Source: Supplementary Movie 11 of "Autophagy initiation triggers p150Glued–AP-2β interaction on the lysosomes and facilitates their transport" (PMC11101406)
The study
The authors use cultured rat neurons, Rat2 rat fibroblasts and HEK293T cells to study how the dynactin subunit p150Glued and the endocytic adaptor subunit AP-2β come to associate, and whether mTORC1, autophagy, CLIP-170 and microtubule dynamics matter for it.

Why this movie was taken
It belongs to a set of control movies (Movies 11-14) checking what a low dose of the microtubule drug nocodazole does to proteins that bind growing microtubule plus ends. A Rat2 fibroblast expresses CLIP-170-GFP (green), a plus-end tracking protein. The frames are labelled "nocodazole"; the paper gives 100 nM, added 1 h before live imaging. Single panel, one channel. The frame interval, total duration and scale bar length are not given in the material available, and no clock is printed. The file has 600 frames.

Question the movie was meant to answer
How is CLIP-170-GFP distributed, and does it move, in a cell treated with low-dose nocodazole?

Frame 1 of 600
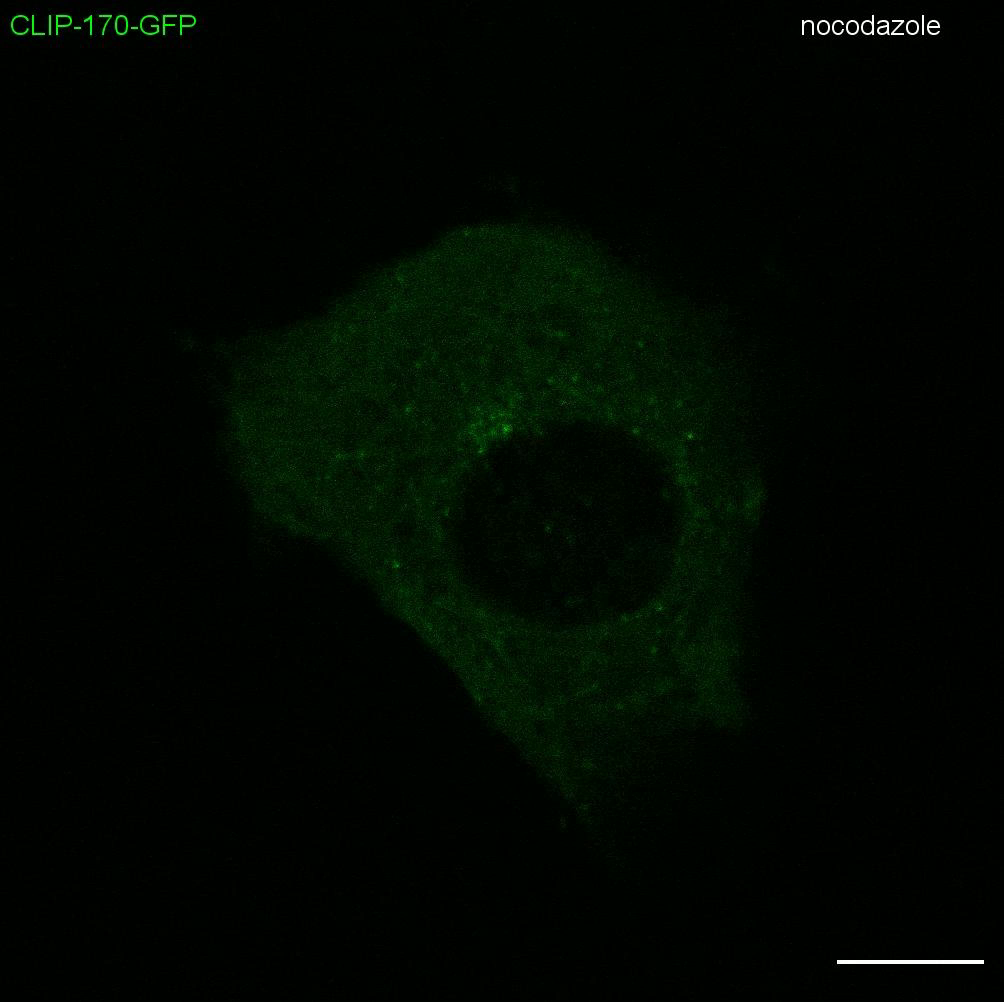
This Rat2 fibroblast carries CLIP-170-GFP, a reporter of growing microtubule plus ends. From other work, CLIP-170 binds through its CAP-Gly domains to EB1 and tyrosinated tubulin at the growing tip, exchanges there within seconds, and can recruit p150Glued through its C-terminal zinc knuckles. In an untreated fibroblast this usually appears as many short comets running outward toward the cell edge, each lasting only while its microtubule grows. Nocodazole binds tubulin; at around 100 nM it generally suppresses plus-end growth and dynamics while leaving many microtubules in place, whereas micromolar doses dismantle the array. The movie therefore asks whether CLIP-170 still sits on tips and travels once growth is curbed.

An hour into treatment, most CLIP-170 appears to be in a soluble cytoplasmic pool, seen as a diffuse haze that is largely excluded from the nucleus. Superimposed are small, mostly round puncta, with a denser cluster against one side of the nucleus, probably the centrosome-Golgi region, though no marker confirms it. I see no clear radial array of elongated comets, which fits reduced tip growth. The puncta could be short residual tip patches, stalled ends or small CLIP-170 aggregates, and a single frame cannot show whether they move.

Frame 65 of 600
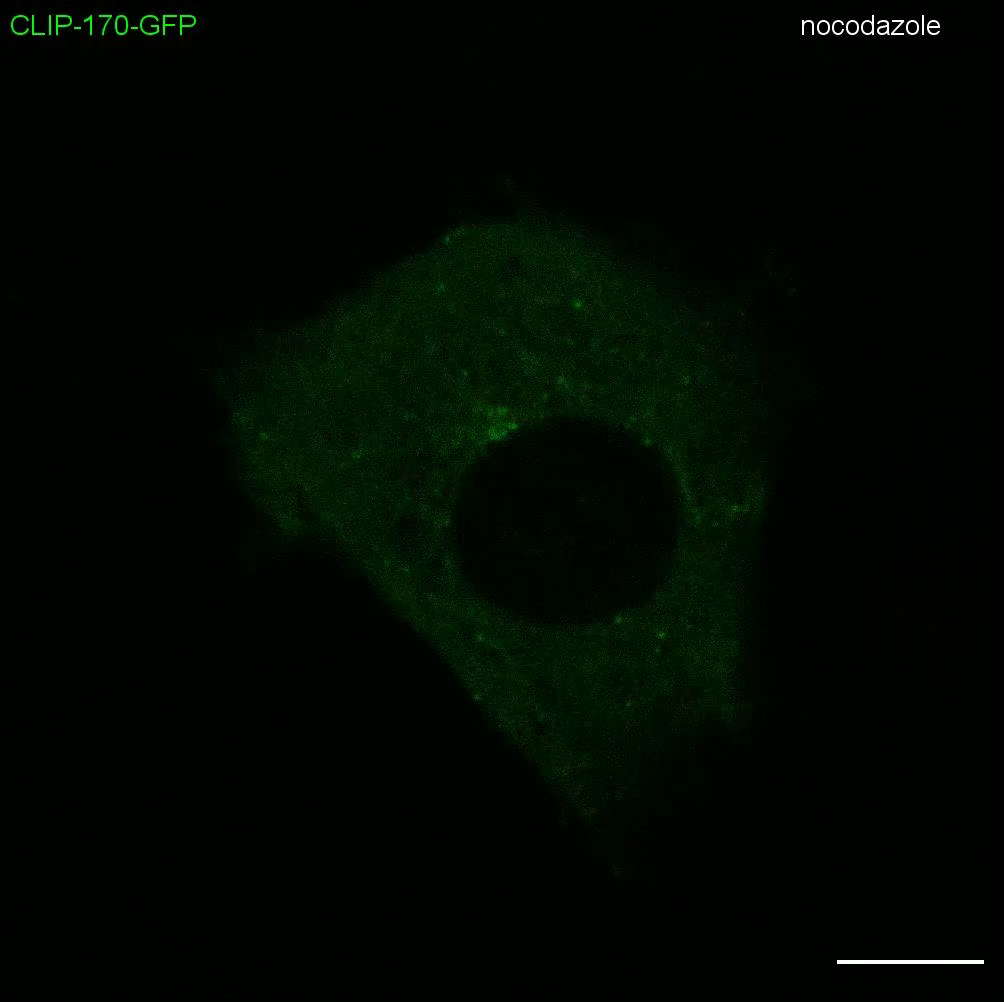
CLIP-170 in this cell is in two states: a juxtanuclear cluster that holds its place, and scattered puncta that appear and vanish almost where they stand. The cluster stays against the nucleus throughout, although its individual spots rearrange, and midway thin streaks and rows of spots fan out from it. That strengthens the guess that it marks a microtubule-organizing centre, where CLIP-170 probably loads onto short or newly nucleated microtubules.

Farther out, puncta typically last about 18 frames. None that I could follow for at least eight frames ends more than about a tenth of the scale bar from where it began. Turnover argues against most of them being fixed aggregates, and lack of travel argues against freely growing tips, so CLIP-170 exchanging on paused or barely growing ends fits best. Sites on the far nuclear rim last longer: one fades as a neighbour along the rim brightens, and that neighbour is still there at the end.

The nuclear cross-section widens and its haze weakens while the cytoplasm hardly dims, so the focal plane is probably shifting; some puncta may simply leave or enter it. The large soluble pool remains.

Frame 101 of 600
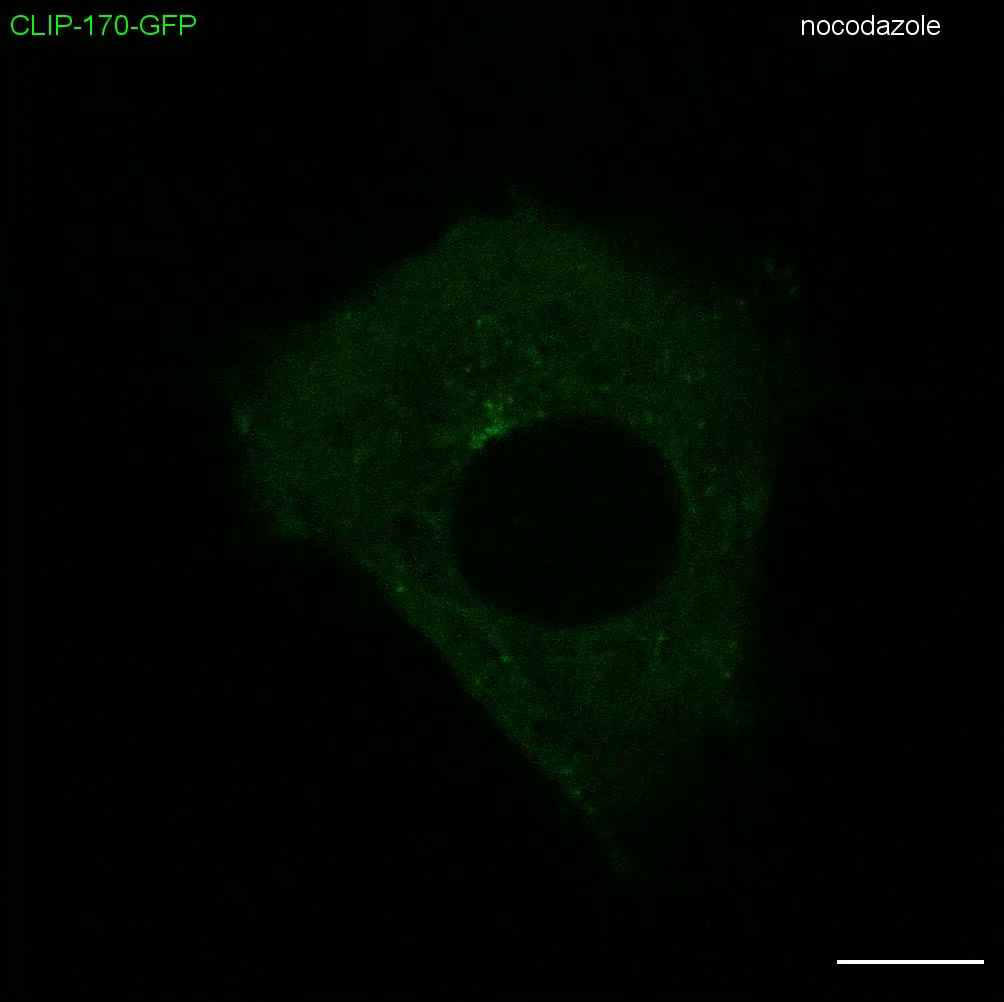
CLIP-170 keeps turning over on scattered sites while holding one stable focus beside the nucleus. That focus persists but changes form: its spots flatten along the nuclear rim, then by the end extend outward into the neighbouring cytoplasm as a looser group. This suits short microtubule ends gaining and losing CLIP-170 around an organizing centre better than a rigid aggregate, although clustered membrane-associated CLIP-170 could look similar.

Elsewhere, a small group of puncta becomes distinct between the nucleus and the cell edge midway through, stays in roughly the same area over the next samples, then fades. A growing tip would normally have moved on, so these are probably paused or slowly growing ends, though I cannot match individual spots with certainty. The lingering spot on the far nuclear rim is now lost, which weakens the earlier aggregate reading, unless it left focus. The soluble pool still dominates, and no outward comet stream has appeared.

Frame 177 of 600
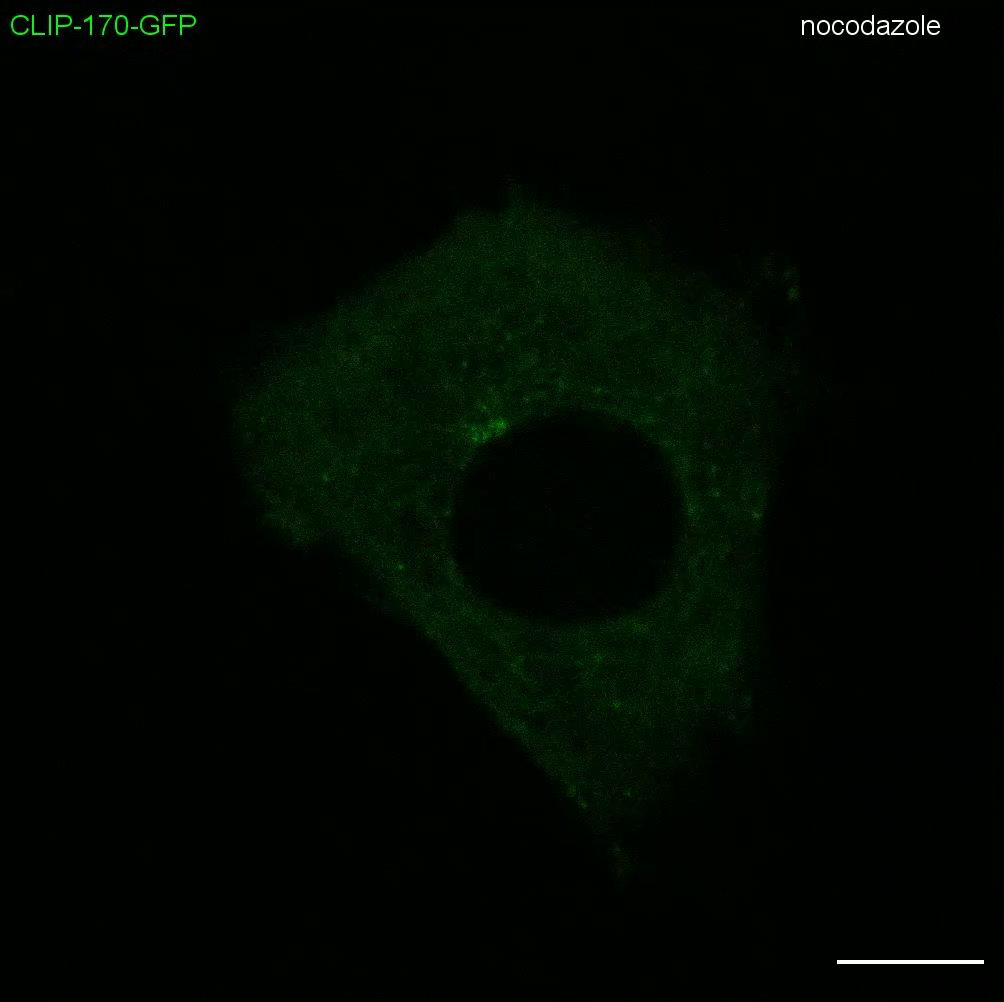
CLIP-170 settles into a steady state: the juxtanuclear focus stays anchored while scattered sites elsewhere keep gaining and losing the protein. The focus still projects into the cytoplasm through the middle of this interval, then lies flatter along the nuclear rim for the rest of it. Because it had flattened and spread before, I now read the earlier outward extension as reversible rearrangement rather than the start of growth. CLIP-170 exchanging on short, hardly elongating microtubule ends would give this, as would slight shifts of a clustered organelle; the movie cannot separate them.

Puncta around the nucleus and along the cell margins mostly differ between views, without forming an outward series. A few spots in the thin outlying region beyond one corner of the cell persist, so some CLIP-170 sites there are long-lived, perhaps stalled ends or aggregates. The soluble pool looks slightly dimmer, probably from bleaching, which could make weak tip patches harder to detect.

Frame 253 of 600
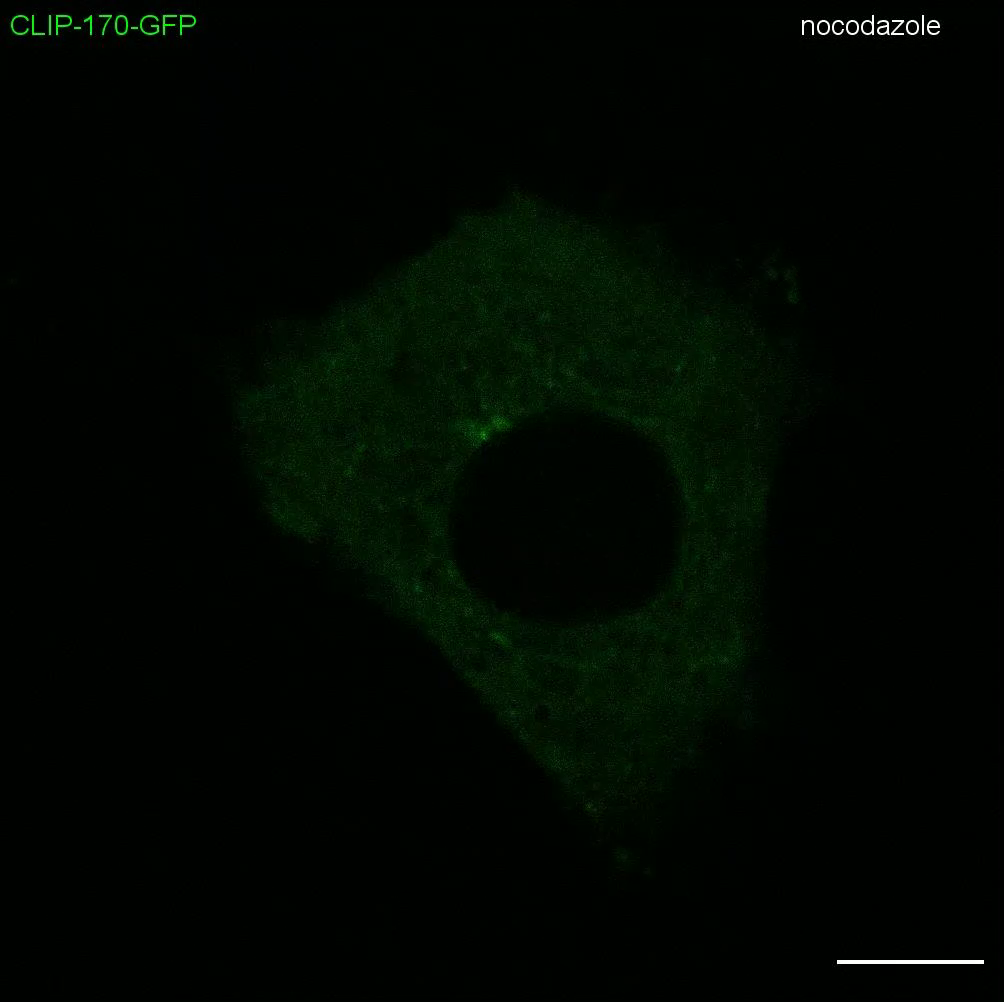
CLIP-170 keeps its anchored focus beside the nucleus, and a second site on the opposite side of the nucleus now proves fairly long-lived. The focus barely moves; its separate spots merge into a more compact, less granular patch by the end, another reversible-looking rearrangement. The second site, between the nucleus and the long cell margin, recurs in the later views within a small area and ends as a short streak. A freely growing tip would probably have left that area, so I favour a paused or slowly growing end, or a few ends close together. A small CLIP-170-bearing organelle or aggregate would look similar, and I cannot prove it is one object throughout.

Elsewhere, puncta between the focus and the cell edge show up midway and are mostly gone by the end, without forming an outward series. Spots in the thin outlying region persist. The diffuse pool remains dominant, which fits suppressed tip growth, although this movie has no untreated cell for comparison.

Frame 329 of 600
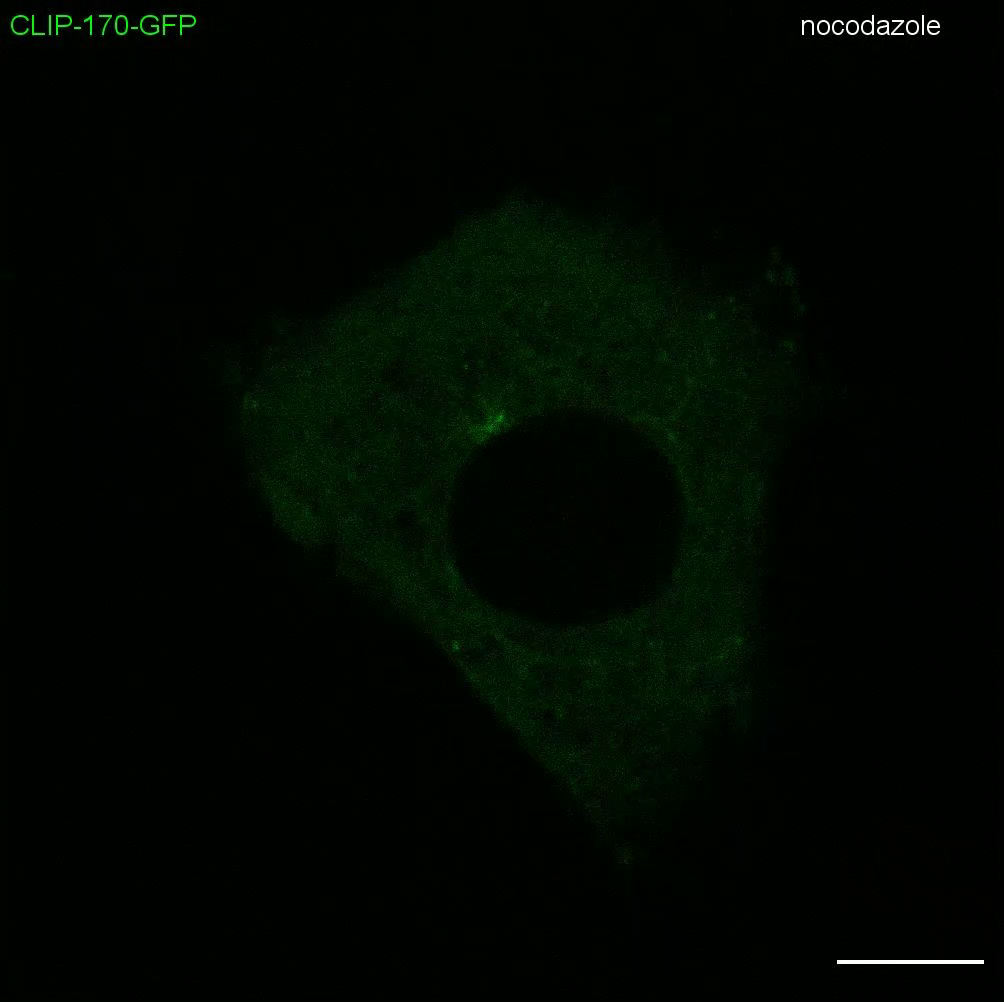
The juxtanuclear CLIP-170 focus opens out again without leaving its place. It begins as a low patch along the nuclear rim, then from about the middle of the interval extends into the cytoplasm, ending as a small tuft with short spikes. This fits CLIP-170 loading onto short microtubule ends around an organizing centre, probably in abortive growth, since the spikes stay close to the focus. Rearranging membrane carrying CLIP-170 remains possible.

The second site, between the nucleus and the long margin, fades early, lights up again in the same small area in the later part, then weakens by the end. A place that repeatedly loses and regains CLIP-170 without moving suits a paused end, or a few ends held together, better than a stable aggregate, though small focal shifts could make it blink. A separate bright spot appears on the nearby margin at the end.

Other puncta change between views, including new ones near the cell edges, while the outlying spots persist. None of the puncta that could be followed travels appreciably. The soluble pool still dominates, so turnover continues without sustained tip travel.

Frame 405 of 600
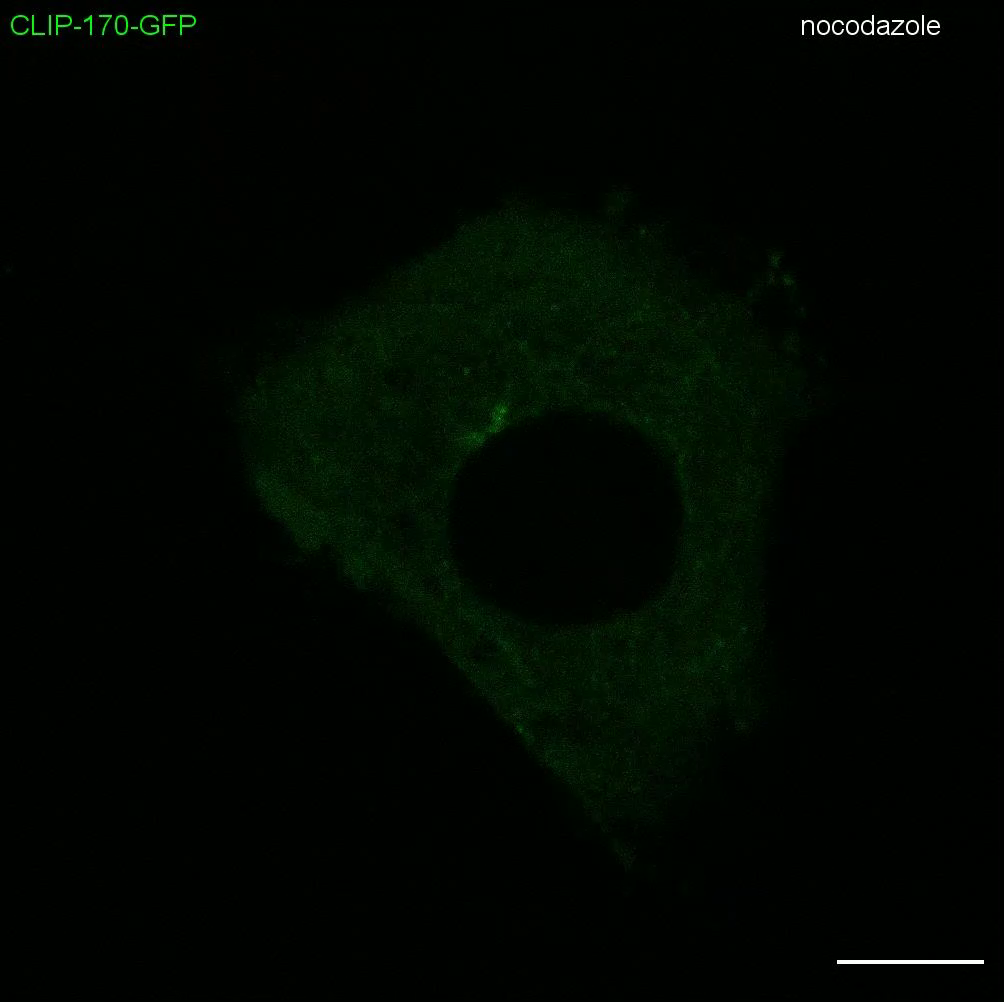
CLIP-170 stays concentrated at the juxtanuclear focus, which is again reshaped in place. The tuft's short spikes are clearest early, then recede; by the later views CLIP-170 sits in two neighbouring patches, one on the nuclear rim and one just beyond it. No spike has become a travelling comet, which supports abortive or slow growth near an organizing centre, though a rearranging organelle is still possible.

Loose puncta appear between the focus and the cell edge midway and mostly disperse. One small spot just outside the focus, however, holds nearly the same place throughout, where a spot has shown with brief gaps since early in the movie. It lies in a small dark gap in the soluble pool, as a vesicle would make, so organelle-bound CLIP-170 or an aggregate is at least as likely as a paused end. The margin spot fades, while the second site between the nucleus and the long margin relights midway and again at the end, still in its small area, as a paused end might.

The cell edge is also remodelling: the margin beside the nucleus becomes lobed and advances slightly, and a small protrusion forms at the opposite edge. The soluble CLIP-170 fills the lobed margin, without tip comets leading it, so actin probably drives this, though actin is unlabelled.

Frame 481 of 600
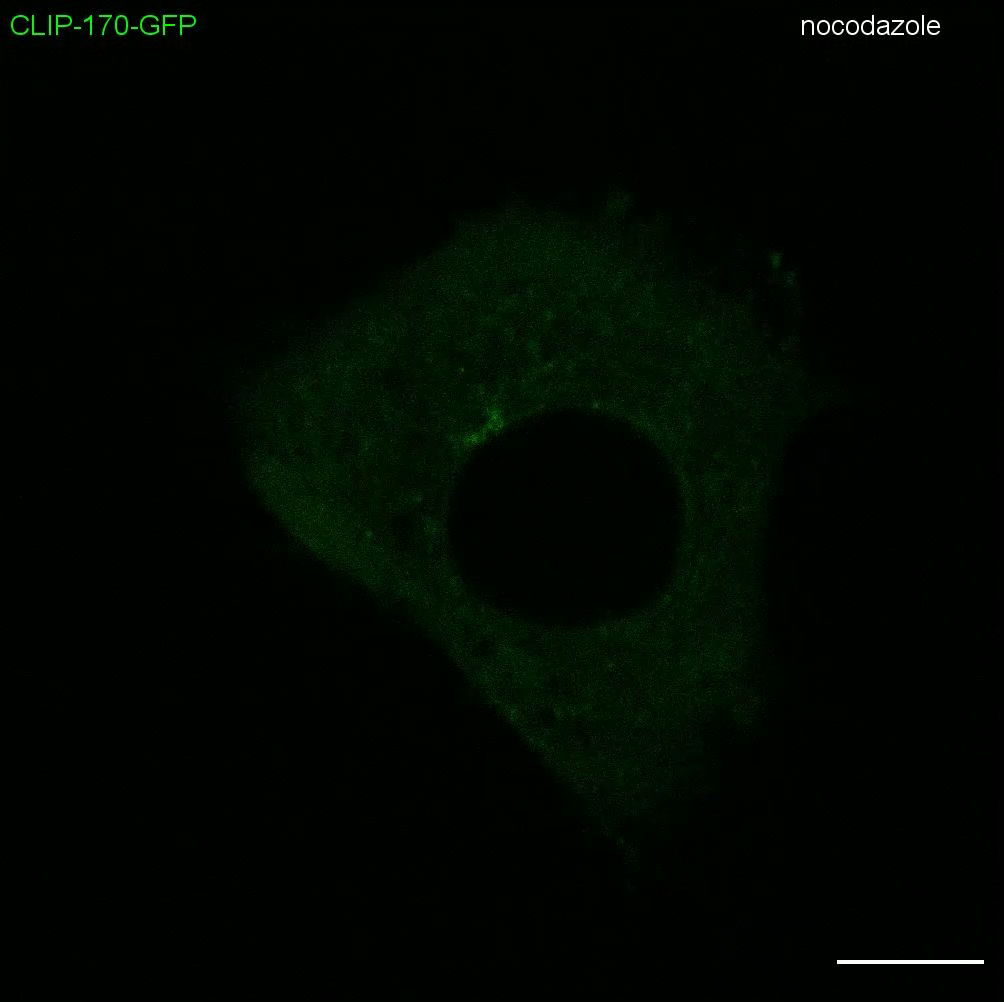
CLIP-170 remains anchored at the juxtanuclear focus and again only rearranges there: the two patches seen before become one irregular, granular band along the nuclear rim, with a small bump into the cytoplasm at the end. The focus sends out no travelling comet, so the earlier reading of short, barely elongating ends near an organizing centre still holds, as does the organelle alternative.

Most scattered sites keep turning over within small areas. Several puncta appear between the nucleus and the lobed margin midway; most are brief, but one beside the nuclear rim keeps its position through almost the whole interval and another creeps only slightly. The second site, nearer the long margin, dims to a faint streak, as if CLIP-170 were leaving a paused end, unless it is slipping out of focus. The small spot just outside the focus still holds its place.

The lobed margin has filled in and smoothed, while the small protrusion opposite persists. Soluble CLIP-170 occupies the margin without comets leading it, so edge remodelling apparently continues while tip growth stays suppressed, probably driven by unlabelled actin.

